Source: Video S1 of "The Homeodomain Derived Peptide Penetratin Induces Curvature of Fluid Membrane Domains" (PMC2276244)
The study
The authors add Penetratin, a basic 16-residue peptide derived from the Antennapedia homeodomain, to artificial lipid membranes and test whether the physical state of the lipids (liquid disordered or liquid ordered, "raft-like") affects how the membranes respond.

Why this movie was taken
It belongs to the observations on giant unilamellar vesicles (GUVs) in the liquid disordered phase. There are no cells. GUVs are grown by electroformation on platinum electrodes in low-salt buffer, and peptide solution is added close to them. The peptide carries carboxyfluorescein (CF-Penetratin), so bright signal in this single-channel greyscale wide-field fluorescence view reports where the peptide is; the lipid itself is not labelled. The exact lipid mix is not given for this file (egg-yolk PC, DOPC or PC/PG 9/1 were used as fluid membranes). Single panel; observation normally at 25 °C. GUVs in the study are 10 to 100 µm across. Frame interval, scale and time since peptide addition are not stated.

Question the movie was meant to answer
What, if anything, happens to the shape and arrangement of fluid-membrane giant vesicles exposed to the fluorescent peptide?

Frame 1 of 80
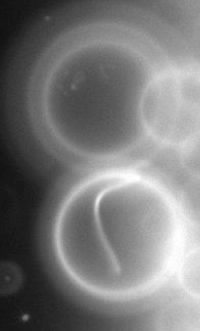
These giant vesicles are closed lipid bilayers in the fluid, liquid disordered state, where lipids diffuse freely and the sheet bends easily but resists stretching. Without cytoskeleton or proteins, their shape depends on area-to-volume ratio, tension and any asymmetry between the two leaflets. Penetratin, strongly cationic and amphipathic, is known to adsorb to lipid headgroups. Peptide arriving from outside would load the outer leaflet first, and the experiment asks whether that binding alone can reshape vesicles or stick them together.

CF-Penetratin is already on the membranes: the unlabelled lipid is visible as bright rims, so this is not a pre-peptide baseline. The lower vesicle stays round but holds a long, curved, peptide-rich tubule, which appears to join its rim near the upper neighbour and end freely inside. If it is an invagination, its lumen opens to the outside and peptide could line it from there; spare membrane area would be needed to build it. One frame cannot show whether peptide made it or whether it remains from electroformation. The vesicles crowd against one another, especially on the side probably nearer the electrode, but adhesion is unproven. The upper vesicle's double, fainter rim is probably defocus, so its brightness cannot be compared as peptide load.

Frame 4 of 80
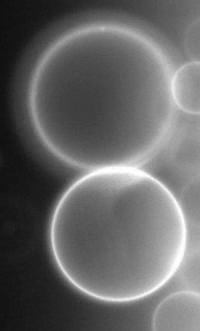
The membranes probably did not remodel here. The focal plane seems to have moved through the vesicles, so the apparent loss of the tubule should not be read as retraction. Its far part widens and fades in place before the part nearer the rim, while both large vesicles' rims sharpen and the small out-of-focus bodies outside vanish. A tubule being pulled back into the vesicle should instead stay sharp and shorten. A hazy remnant near its base fits a tube sloping out of focus, although some real movement could be hidden.

The lower vesicle's wider, crisper outline suggests a section nearer its equator. The earlier view was therefore off-equator, and the tubule's free end and position inside the vesicle are less certain than I described.

Both vesicles stay nearly circular where they meet, without an obvious broad flattened contact, so strong adhesion is not evident. CF-Penetratin looks brighter there, but overlapping membranes and tubule haze could add up to that signal without local peptide enrichment.

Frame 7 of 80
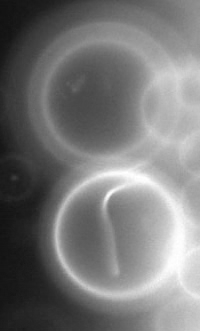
The tubule has persisted, which supports my reading that its disappearance was a focus change rather than retraction. As focus returns, its part near the rim sharpens first and the far part follows, ending again in a small tip deep inside the lower vesicle, so the tube slopes through different depths. A membrane tube that lasts with no visible pulling needs low tension or a preferred curvature to hold it. Peptide simply wedging into the outer leaflet would favour outward bulging, so an inward tube would need another effect. Earlier work on giant vesicles saw Penetratin make inward tubes and proposed that the cationic peptide gathers and compresses the outer lipids, with bridging across the tube's lumen then stabilising it (PMC1790702). This movie has not shown growth.

Partway through this interval, with both large vesicles in focus, the place where they meet looked broad and peptide-bright. Each outline is still close to a circle, and the two circles only just meet, so their merged rim glow can make most of that band. Bridging by Penetratin is possible but not shown. Small bright specks over the upper vesicle may be peptide-rich clumps or attached lipid.

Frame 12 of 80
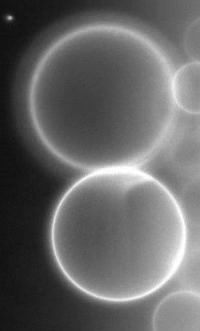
The membranes held their architecture: as the focus swept through the pile and back, the lower vesicle kept its tubule. For a moment most of its length, down to the rounded tip, was sharp at one depth. Later only the bend near the rim was sharp, so the base lies near the equator, beside the contact with the upper vesicle, and the rest runs off-plane. Its fade now is again defocus, with no sign of growth or retraction. Slight changes in its bend may be the flexing expected of a fluid membrane tube.

A short thread appeared briefly beside the specks on the upper vesicle, possibly a second, smaller tubule.

I overstated the crowding: some smaller vesicles sharpen only at other depths, so their overlap with the large ones is partly projection. The large pair does share a bright contact, now with both rims nearly in focus, but bridging by Penetratin remains unproven. Small peptide-bright particles drift past while the pair stays put, suggesting that it is anchored.

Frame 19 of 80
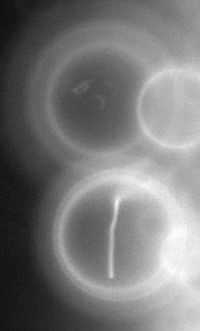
The membranes again kept their shape while the focus swept to the upper vesicle's equator and back beyond the lower one's. The lower vesicle's inward tubule reappears in order: base at the rim, bend, then a long, nearly straight section that is sharp along its whole length to a blunt tip. Much of it therefore lies at one depth, correcting my picture of a steadily sloping tube. It spans over half the vesicle's diameter, with fairly even width and no beading, which suits low membrane tension. Compared with its earlier sharp view, its bend has swung toward the neighbouring vesicles while the tip has hardly moved, so the tubule is slowly turning. Bending elasticity can keep even a fluid bilayer tube this straight without an internal support.

Near one pole of the upper vesicle, the specks resolve into a short, hollow-looking outline and a curved thread, probably small invaginations or attached lipid rather than peptide clumps.

The large vesicles' equators lie at different heights. The upper one, now seen sharp, stays round where it faces its neighbour, so touching or overlapping rims explain the bright contact without strong adhesion.

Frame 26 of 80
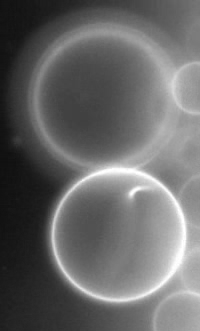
The inward tubule swings within the lower vesicle: its bend moves toward the neighbouring vesicles and its tip the other way, while the vesicle stays put. This continues the turn seen over the earlier frames and keeps its direction, so it is not just random thermal bending. The shaft also bows, which a thin bilayer tube with a free end can do easily. Peptide-bright particles on the open side all drift in one direction, from the lower vesicle toward the upper, so a shear flow that slowly turns the vesicle or its contents is a likely cause. Focus moved past the equator and back, but the swing is seen in views that were sharp to the tip. The visible length hardly changed, so I see neither growth nor retraction, and the final loss of all but the hooked base is defocus.

At its equator the lower vesicle is round, rimmed with CF-Penetratin, and shows no flattening where the upper vesicle touches it, which weakens the case for strong adhesion. The tubule's base points toward the rim on the neighbours' side, not right at that contact as I suggested, and its junction remains unresolved.

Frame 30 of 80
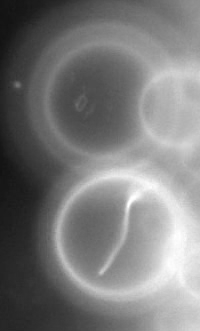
The lower vesicle's inward tubule now looks continuous with the vesicle's own membrane. As focus passed near the equator, the tubule's hooked base, labelled by CF-Penetratin, ran almost up to the rim, on the side toward the smaller vesicles and away from the main contact. This strengthens the invagination reading and narrows the junction I had left unresolved, although blur still hides whether the neck opens to the outside.

When focus left the equator again, the base, shaft and blunt tip came back in that order. The tube is now a shallow S at roughly its earlier length, so it is not growing or retracting. Its bend has moved further toward the neighbours and its tip further away from them, so the same slow, one-way turn continues; thermal flexing can shape the tube but would not keep this direction. A particle on the open side again drifts from the lower vesicle toward the upper, as a steady shear flow would carry it.

The small hollow outline and thread returned near the upper vesicle's pole, so they are probably bound to its membrane rather than drifting. The large vesicles stayed round where they meet, and their bright contact could simply be two adjoining labelled rims.

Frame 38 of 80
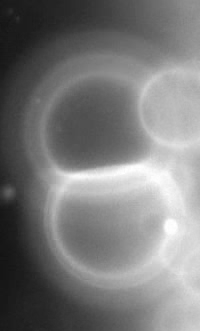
The two large vesicles now adhere: between one frame and the next, their rounded outlines gave way to a broad, nearly flat, CF-Penetratin-bright contact. The upper vesicle jumped toward the lower one and the lower moved less than half as far to meet it, while the smaller neighbours stayed put, so this is neither stage drift nor focus alone. A gap in the recording could hide the intermediate steps. I had read the contact as mere overlap; firm adhesion is now evident. Penetratin has joined touching giant vesicles in other work (PMC1790702) and probably bridges the facing bilayers here with its positive charges. Two adjoining labelled membranes also add brightness.

The lower vesicle's tubule was sharp right up to the frame before, at similar length and still turning the same way. It is now missing although the depth is similar, and the upper vesicle's hollow outline and thread are gone from view too. Deforming a vesicle at fixed volume demands extra area and raises tension, so stored membrane may have been drawn in, though displacement or defocus could still hide some of it. A compact, intensely bright body has appeared at the lower vesicle's rim, perhaps collapsed tubule membrane or the remains of the small bright vesicle seen there earlier.

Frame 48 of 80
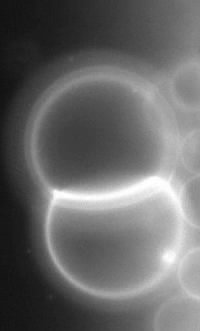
The two large vesicles stay joined without merging: a membrane partition separates them throughout, though hemifusion within it cannot be excluded. The whole pair drifts along its long axis in the direction of the lower vesicle, by about a sixteenth of that vesicle's diameter before the focus changes, while the smaller neighbours stay put. With the lower vesicle now in focus, the contact ends in a sharp corner where the free membranes diverge, as expected when adhesion pulls against membrane tension. The contact is not flat as I described but bows into the lower vesicle, suggesting higher pressure in the upper one; a tilted contact seen at a different depth could add to the curve. Its intense CF-Penetratin signal fits peptide held between the bilayers, but two labelled membranes seen edge-on also add brightness.

The tubule is still missing, even near the equator where its base used to sharpen. This strengthens the case that it was lost, probably resorbed as adhesion demanded area or collapsed into the bright body. That body slides along the lower vesicle's rim away from the contact, about three times as far as the vesicle itself drifts. Its first step is the longest and later ones are short, as might happen if an attached lipid–peptide clump were relaxing on a fluid bilayer after the adhesion.

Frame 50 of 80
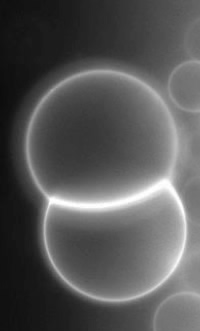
The adhering pair remains joined as a doublet, and with both vesicles now sharp near their equators the partition is still unbroken, so there is no visible fusion. The contact remains curved into the lower vesicle as its pale shadow narrows with focus. The bowing is therefore real, though some tilt probably adds to that shadow. Both ends now meet the free membranes at clear corners.

The upper vesicle is slightly larger, so at equal tension it should have the lower pressure and be the one indented. It is probably the tenser partner, while the lower vesicle had slack to wrap around it. The membrane formerly stored in the tubule could have supplied some of that slack; no tubule is visible here.

CF-Penetratin makes the contact brighter than either sharp rim, but two labelled bilayers pressed together should do that on their own. The contact is also saturated in the recording, so it cannot show whether peptide is concentrated between the bilayers. The bright body's abrupt disappearance coincides with refocusing and is not evidence of detachment.

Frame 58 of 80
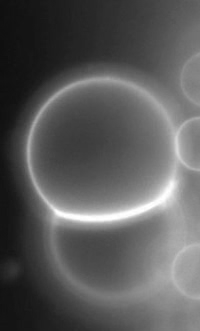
The doublet stays in firm adhesion, with no sign of fusion. The focus passes from the lower vesicle's equator through the upper one's, and the curved, CF-Penetratin-rich partition stays unbroken at each depth. Toward the smaller vesicles, the bright contact now follows the upper vesicle's rounded outline up its flank, while the lower vesicle's free membrane branches away. This supports a tenser upper vesicle sitting in a slacker partner that wraps around it. The partition's apparent extension with depth suggests a tilted, cup-shaped contact, and any slow spreading would be hard to separate from the changing focus.

The tubule does not reappear as focus leaves the lower equator, which adds to the evidence that it was lost, though only some depths were sampled.

A smaller vesicle sharpens beside the upper one, its rim brighter where they meet. Peptide could be joining this pair too, but overlap is equally possible. A tiny ring-like body, probably a small vesicle, drifts past from the lower vesicle's side toward the upper. The upper vesicle creeps the other way, by about a twentieth of its diameter, as part of the pair's slow drift toward the lower side, so any anchoring to the electrode side must be loose.

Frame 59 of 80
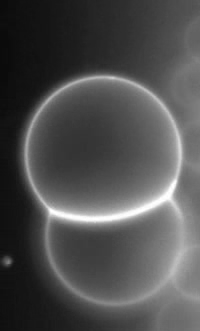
The doublet remains adhered and unfused; from the previous frame the change is mainly one of focus. Both large vesicles are now near their equators, and an unbroken, CF-Penetratin-rich partition still separates them, bowing into the lower vesicle. This depth nearly matches one seen at frame 52, shortly after the doublet came into focus, and the comparison shows slow change: the vesicle centres are about 3 per cent closer and the bow is slightly deeper, with both radii almost unchanged. The adhesion is therefore probably still advancing a little into the slacker partner. Sharp corners at both ends show that partner's free membrane pulling away from the contact.

On the side toward the smaller vesicles, the lower membrane now branches off clearly, yet a bright spur continues a little way up the upper vesicle's flank. This is probably the edge of the tilted, cup-shaped contact lying at another depth, though a peptide-rich patch on the free membrane would look similar.

I should weaken my suggestion that peptide joins the smaller neighbour to the upper vesicle: at its wider section the upper vesicle stays smoothly round there, without a distinctly bright or flattened contact. The neighbour has blurred, however, so contact at another depth remains possible. No tubule is visible inside the lower vesicle.

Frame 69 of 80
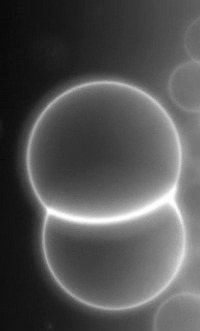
Adhesion persists without fusion and still advances slowly. After refocusing near the lower vesicle's equator, the depth changes little, giving a fairer test than the earlier focus sweeps. The CF-Penetratin-rich partition stays unbroken and bowed into the lower vesicle. Over these frames the vesicle centres come about 2 per cent closer and the corners move about 2 per cent apart, while both radii stay the same. Attraction across the contact, peptide-mediated if that is the cause, therefore seems to be close to, but not yet at, balance with membrane tension. Slow drainage of the water between the bilayers, or of slack membrane into the free surface, could limit the pace. The pair as a whole also keeps drifting toward the lower side.

Both outlines and the contact smear together for a moment, along the pair's long axis and away from the direction of drift, then return to the same shape, while the neighbours stay sharp. This is brief motion of the pair during image capture, not membrane thickening.

The bright spur on the upper flank softens into a wedge at the corner, favouring a tilted contact over a peptide patch. The tubule is still absent at this steady depth, further supporting its loss.

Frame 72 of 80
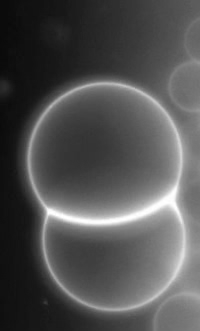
The doublet is now close to its adhesive balance, with no fusion or peeling. At nearly constant depth, the CF-Penetratin-rich partition keeps its bow into the lower vesicle, both corners hold their angles, and the centres come together by less than half a per cent. Attraction across the contact therefore appears to be nearly matched by tension in the free membranes, with the tenser upper vesicle resting in its slacker partner.

Both vesicles and the contact creep by similar amounts toward the lower side, while the smaller neighbours stay put. The pair is continuing its slow drift as one body, with little of the motion coming from growing adhesion. Small peptide-bright particles outside drift the opposite way, so that local flow is not simply carrying the pair along, and any anchoring must be loose enough to let it move.

Neither lumen brightens noticeably, so there is no sign of abrupt peptide entry, although out-of-focus light would hide a small leak. The tubule remains absent.

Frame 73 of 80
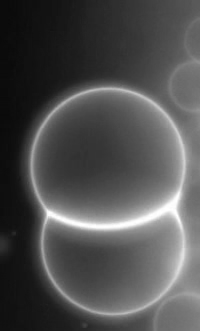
The adhered doublet jumps further along the course it was already drifting: it shifts along its long axis in the direction of the lower vesicle and turns by about 3 degrees. The smaller neighbours stay put, so this is not stage drift. The upper vesicle swings toward them, the lower one moves slightly the other way, and the end of the contact nearer the neighbours moves farther than the opposite end. The vesicles' widths hardly change, but their centres are about 2 per cent closer and the corners about 2 per cent farther apart, so the contact has spread slightly as well. The CF-Penetratin-rich partition keeps its bow and continuity. The adhesion is therefore strong enough to carry both vesicles together without peeling or fusion.

Local flow or a pull from a flexible lipid attachment probably drove the motion. The displacement is several times the usual drift for a single frame step, so a recording gap may hide its course and the last of the spreading.

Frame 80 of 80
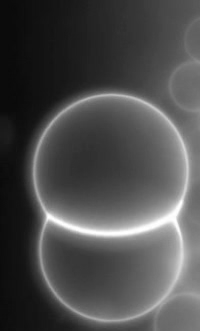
The doublet keeps travelling and turning as one body, and its adhesion holds to the end of the movie. It drifts steadily along its long axis toward the lower vesicle. The upper vesicle swings toward the smaller neighbours and the lower one slightly away, turning the pair by another 3 degrees or so, and the corner nearer those neighbours advances at least three times as far as the other. Both diameters, the centre spacing, the corner separation and the bow of the partition now stay the same, so the slow spreading has stopped: the binding attraction balances membrane tension, without peeling or fusion.

A hazy particle on the open side drifts the opposite way, as it would in a shear flow that also turns the pair in this sense; a pull from an attached lipid strand could add to the drift. The smooth motion makes slow transport the likelier cause overall.

The CF-Penetratin-rich contact stays brighter than the free rims. That fits peptide bridging the bilayers, but two labelled membranes side by side would look much the same, and without a peptide-free comparison the movie cannot prove it. Neither lumen visibly fills, and the tubule has not returned.

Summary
Giant vesicles are closed, fluid bilayers whose shape reflects membrane area, enclosed volume, tension and leaflet asymmetry. CF-Penetratin already coats them at frame 1. No real times are given, so I use frame numbers.

In frames 1–37, two large, round vesicles lie close together, and the lower one contains a long inward tubule, apparently continuous with its own membrane. The tubule keeps a similar length, and its repeated disappearances are focus changes. It slowly swings in one direction throughout, while particles outside drift steadily past, so a shear flow probably turns it.

Between frames 37 and 38, the vesicles abruptly adhere along a broad, peptide-bright contact. The tubule, sharp at frame 37, is gone from then on, and small invagination-like structures on the upper vesicle also drop out of view. A bright body appears at the lower rim and slides along it. From frame 38 the pair also drifts slowly toward the lower side. At matched focus in frames 50–73, adhesion still advances a little: the centres come about 8 per cent closer and the corners move about 4 per cent apart. In frames 73–80 the shape stops changing, so adhesion balances membrane tension, while the pair drifts and turns as one body. I see no fusion, and neither lumen visibly fills.

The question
The movie answers this partly. It clearly shows two states of peptide-coated fluid membranes: a vesicle with a long inward tubule (frames 1, 19, 30 and 37), and later two vesicles joined by a broad contact without visible fusion (frames 38–80, clearest at 50, 59 and 80).

Adhesion is seen to arise; the tubule's formation is not. It predates the recording and could come from electroformation. Earlier work found that Penetratin makes inward tubes in PC/PG giant vesicles and joins vesicles that already touch, while the control peptide substance P did neither (PMC1790702), so a peptide cause fits both states. This movie alone cannot establish it, because it has no pre-peptide baseline or peptide-free control. It also cannot show whether membrane fluidity matters, because no liquid ordered vesicle is included.

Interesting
1. The tubule's loss coincides with adhesion, so adhesion may have drawn in stored membrane. Confidence is fairly high for the loss, low for the cause. From the outlines, deforming the lower vesicle at constant volume needs roughly 10 to 15 per cent more area, while so thin a tube holds only a few per cent. Other hidden folds or fluctuations, or some loss of volume, must have contributed. Fast confocal stacks with labelled lipid, plus micropipette-controlled tension, would test this.

2. The contact bows into the smaller, lower vesicle, suggesting that the upper one is tenser. The upper vesicle's estimated area changes by only about 1 per cent on adhering, which fits a partner with no slack to give. Confidence is fairly high for the bow, moderate for the tension difference. Three-dimensional contact angles and fluctuation analysis would test it.

3. The contact is brighter than the free rims, yet the membranes do not visibly fuse. Peptide may bridge the bilayers, but the recorded contact signal, which is saturated, does not exceed the two rims added together, so enrichment is untested here. Confidence in enrichment is low. Ratio imaging against a lipid dye, varied salt, and lipid- and content-mixing assays would separate bridging, hemifusion and leakage.

